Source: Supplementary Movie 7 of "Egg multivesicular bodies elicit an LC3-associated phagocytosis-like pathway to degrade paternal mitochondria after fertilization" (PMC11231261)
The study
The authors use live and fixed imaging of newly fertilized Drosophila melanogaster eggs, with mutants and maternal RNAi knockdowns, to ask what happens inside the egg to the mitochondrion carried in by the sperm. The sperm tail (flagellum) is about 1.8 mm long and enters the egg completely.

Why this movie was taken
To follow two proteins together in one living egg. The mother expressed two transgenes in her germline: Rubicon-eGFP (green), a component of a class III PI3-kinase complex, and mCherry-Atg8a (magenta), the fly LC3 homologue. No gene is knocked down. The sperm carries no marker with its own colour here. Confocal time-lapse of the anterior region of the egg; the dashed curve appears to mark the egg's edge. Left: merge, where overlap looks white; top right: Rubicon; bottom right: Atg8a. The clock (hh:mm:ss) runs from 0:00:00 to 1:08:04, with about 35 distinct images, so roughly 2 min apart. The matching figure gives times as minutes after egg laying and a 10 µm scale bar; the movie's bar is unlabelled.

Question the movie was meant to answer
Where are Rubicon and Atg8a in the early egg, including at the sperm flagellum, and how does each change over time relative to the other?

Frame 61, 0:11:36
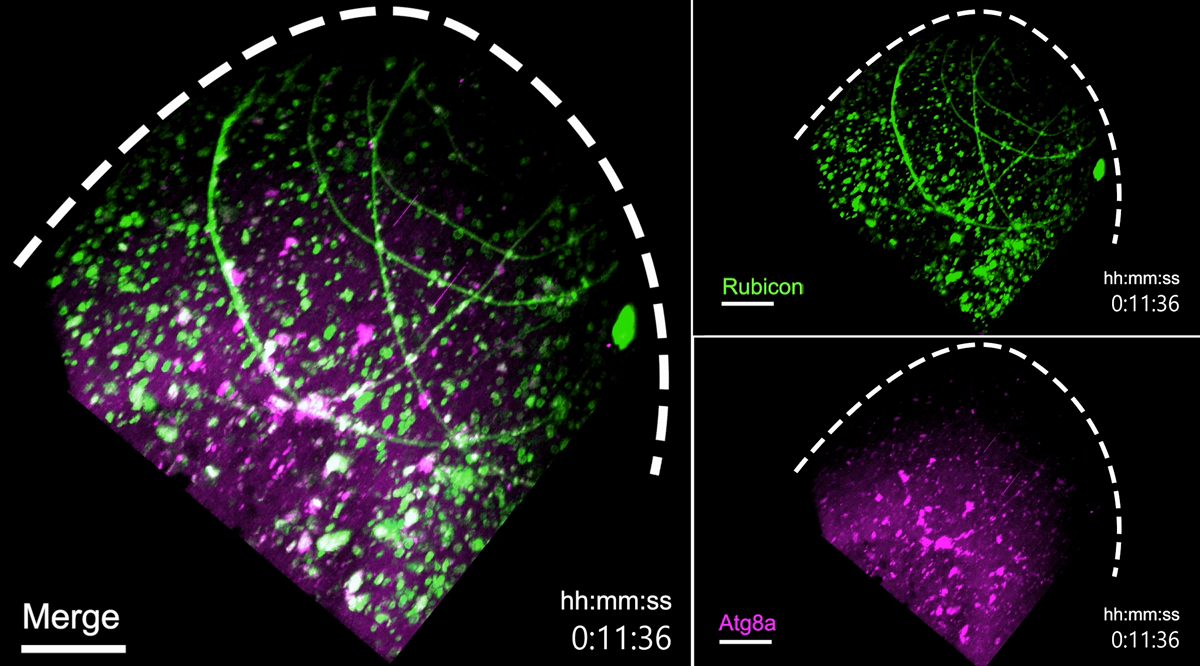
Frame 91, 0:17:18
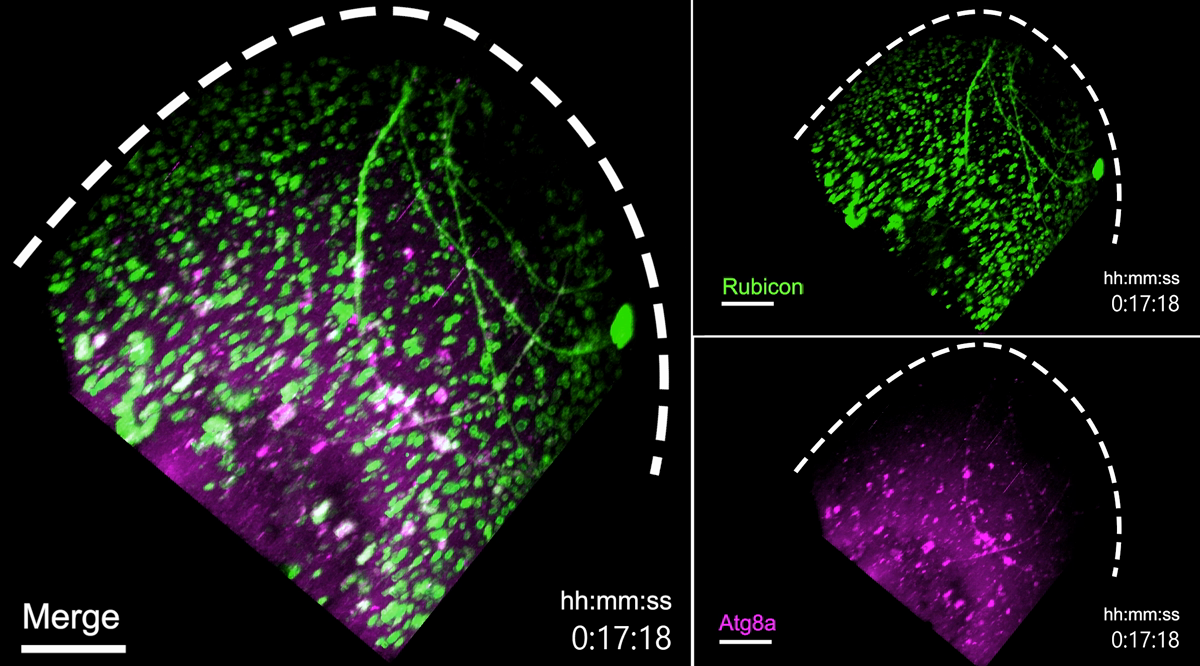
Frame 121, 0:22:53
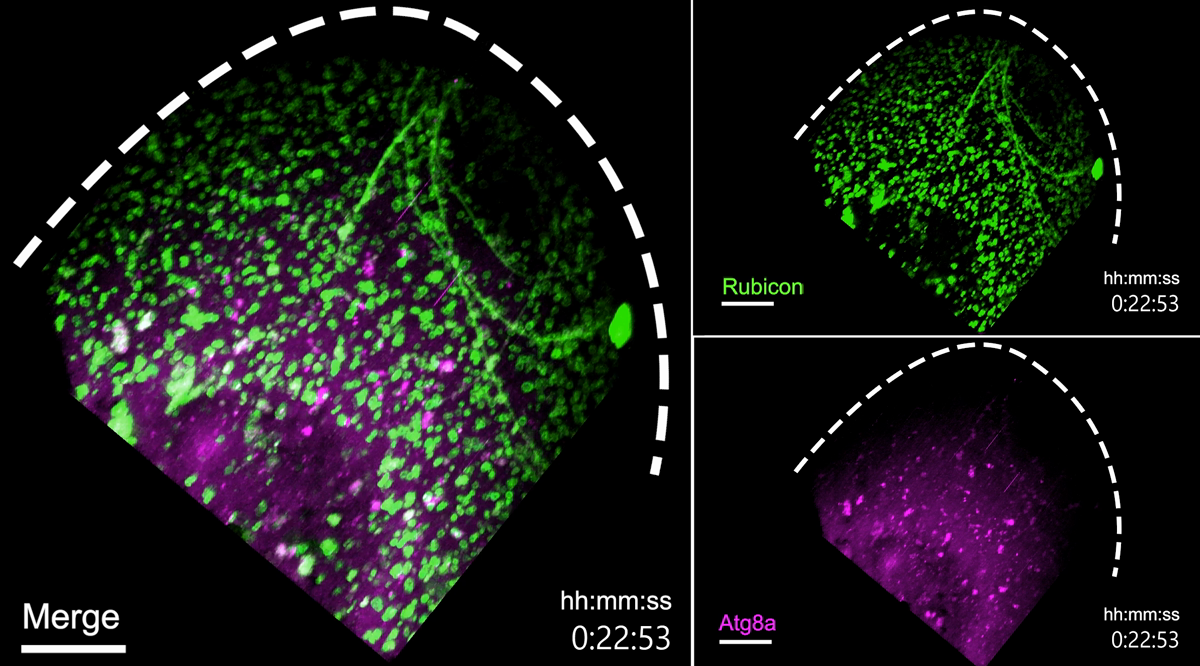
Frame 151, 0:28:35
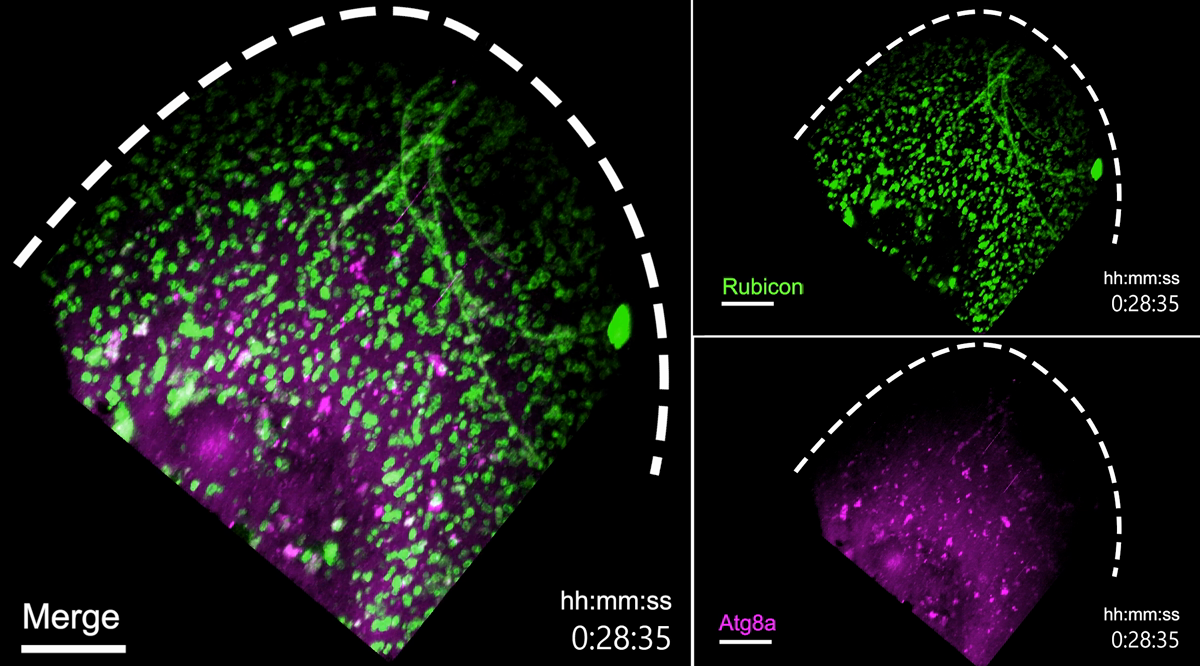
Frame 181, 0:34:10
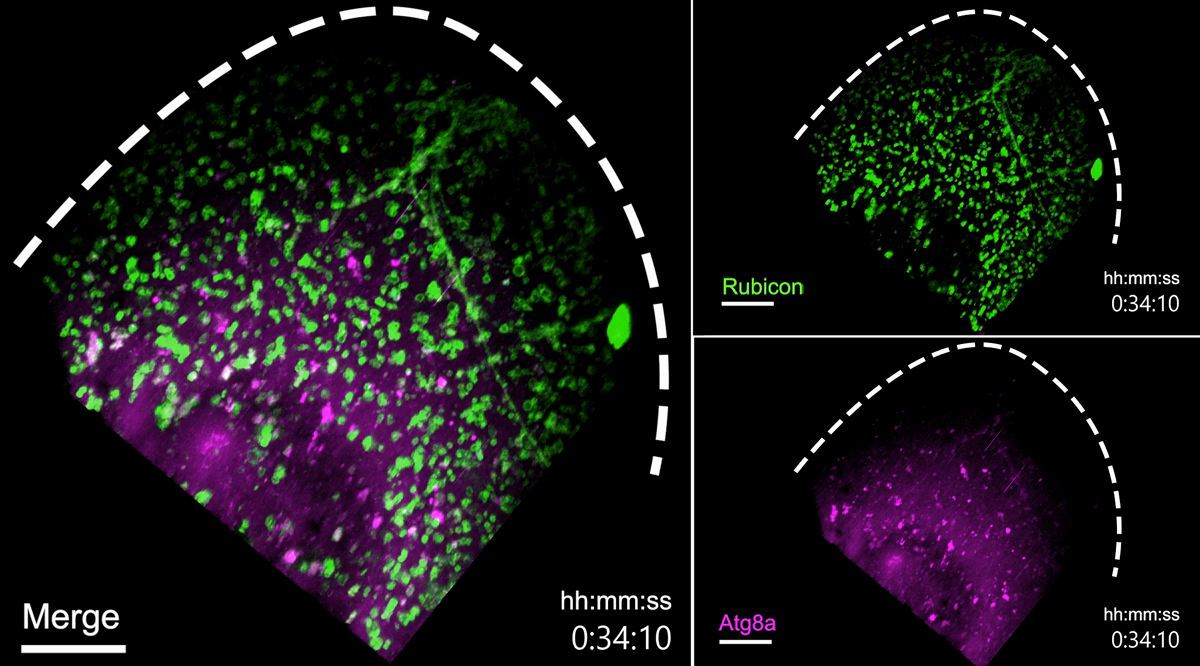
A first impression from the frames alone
Opposite Atg8a trends: free vesicles lose it while the flagellum acquires it. Seen: over the same images in which Atg8a lines appear and persist on the flagellum, free Rubicon vesicles become almost devoid of Atg8a and even show as gaps in cytosolic Atg8a. Inference: the flagellum may compete for a limiting pool of Atg8a conjugation factors, or Atg8a-positive vesicles may be consumed onto it. The two trends could also be independent responses to egg activation. The vesicles thus act as an internal control: Rubicon on a membrane can exist without Atg8a in this egg.

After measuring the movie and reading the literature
Egg vesicles shed Atg8a while sperm tail gains it
In the one fly egg filmed with both markers, free vesicles carrying Rubicon go from about half to about one in five carrying Atg8a in 23 minutes while part of the sperm tail gains Atg8a, and whether the tail draws Atg8a away from the vesicles is untested, though Atg8a spots also fade, more slowly at first, in one Rubicon-depleted egg.

The decisive test, the same film in unfertilized or polyspermic eggs, does not exist among these movies, so whether the sperm tail causes the vesicle change is untested.

A fly egg wraps the sperm tail in vesicles bearing Rubicon; Atg8a joins that sheath minutes later. The first reader saw free Rubicon vesicles do the reverse and suggested that the tail might draw Atg8a, or its conjugation machinery, away.

The vesicle half is real in the one egg filmed with both markers. The movie has 13 distinct images, 5.7 minutes apart. Small free Rubicon objects with Atg8a fall from 49% of 166 to 19% of 190 by 22.9 min, chance being 22% and 12%. By peaks, positives drop from 248 to 126 while negatives rise from 151 to 393: fewer positives plus many new Atg8a-poor vesicles in view. It begins at time zero, is not monotone (34% at 39.8 min), and is not near-total outside the dim anterior zone. The claimed gaps are absent: Atg8a falls to cytosolic level, not below.

The flagellar half is narrower. In dim anterior cytoplasm, positive pixels rise from 19% to 63% while vesicles in the same background fall from 62% to 16%. In brighter cytoplasm there is no rise, and Atg8a per traced pixel falls. Two straight lines fixed throughout are an artefact.

The sink idea is weakened but not excluded. In one rubicon-knockdown egg, where the authors see little tail Atg8a before 40-50 min, summed puncta signal falls 55% by 40 min, against 56% in one control egg. But over the first 25 min the control fades faster (punctate area -48% against -19%), so Rubicon or the sheath may speed the loss. My own tail measurement failed in the control. In the main movie Rubicon-site Atg8a falls more than Atg8a elsewhere (-42% against -24%), against a uniform egg-wide clearance. Largely parallel events remain the better reading, at about 55%. Deconjugation, degradation and movement out of view cannot be told apart.

What survives is the internal control: in this egg many Rubicon membranes carry no detectable Atg8a, so Rubicon is not sufficient. Fig. 6d-g and Supplementary Fig. 7 show the fading; the text reports only recruitment to the tail. The nearest other paper opened describes LC3-positive assemblies breaking up after mouse fertilization, on a slower clock and without Rubicon.

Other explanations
1. Flagellum or sheath as sink for Atg8a or conjugation factors (about 20%). For: opposite trends in the same dim zone; control fades faster than knockdown in the first 25 min. Against: similar summed decline by 40 min in the knockdown; loss under way by 11.6 min; mass mismatch in the traced part. Knockdown also changes Rubicon itself, so the faster control fade could be a direct Rubicon effect rather than a sink.
2. Vesicles physically consumed onto the tail (about 10%). For: white clumps sit on the flagellum at 11.6 min; MVBs coat the tail in the paper. Against: loss is field-wide and Rubicon vesicle number rises.
3. Replacement or focus/redistribution without molecular loss (about 12%). For: Atg8a- peaks 151 to 393; abrupt change of view at 17.3 min. Against: positives halve, and puncta fade in Movies 8-9. Vesicles leaving the imaged depth are not excluded.
4. Bleaching or display scaling (about 3%). Against: cytosolic background falls about 11% by 22.9 min while the small-vesicle positive fraction falls about 60%.
5. Static lines read as flagellar Atg8a: true for two straight lines, not for the curved lines that follow Rubicon.

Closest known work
Nearest opened: PMC11231261 (source, same egg). Same: Atg8a joins the Rubicon sheath after a lag. Left as new: the measured fall of Atg8a on free Rubicon vesicles and its comparison with the sheath. 
PMC11913445 (mouse ELYSA; passages opened): LC3-positive endolysosomal assemblies in oocytes disassemble by the 2-cell stage, a similar kind of reorganisation. It differs in species, timescale, absence of Rubicon and of a sperm-tail comparison; it also cites LC3 structures increasing about 4 h after fertilization, the opposite direction for small structures. 
Not opened, abstracts only: PMC10227080 (Drosophila glia LAP, Rubicon-dependent), PMC8496549 and PMC8122138 (Atg8 lipidation on single membranes). The predecessor paper (source's ref. 42) was not found and not read, so it may already show Atg8 on free egg MVBs.

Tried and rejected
Atg8a from the merge: rejected for green leak. Gap test: no gap on average. Flagellar Atg8a on the sperm mitochondrion in Movies 8-9: failed in the control too (0.34-0.39 on tail vs 0.34-0.37 beside it), so I have no measured proof that the knockdown tail lacks Atg8a; that rests on the paper and the eye. Flagellum in bright cytoplasm: dominated by overlapping puncta. Movie 8-9 summed signal: the analysed area shrinks by 21% and 16% by 40 min, so sums overstate loss; area-normalised, the fall is about 44% and 46% at 40 min, and 58% and 32% at 25 min (arithmetic on). Movie 9 after 45 min includes late flagellar clumps and was not used.

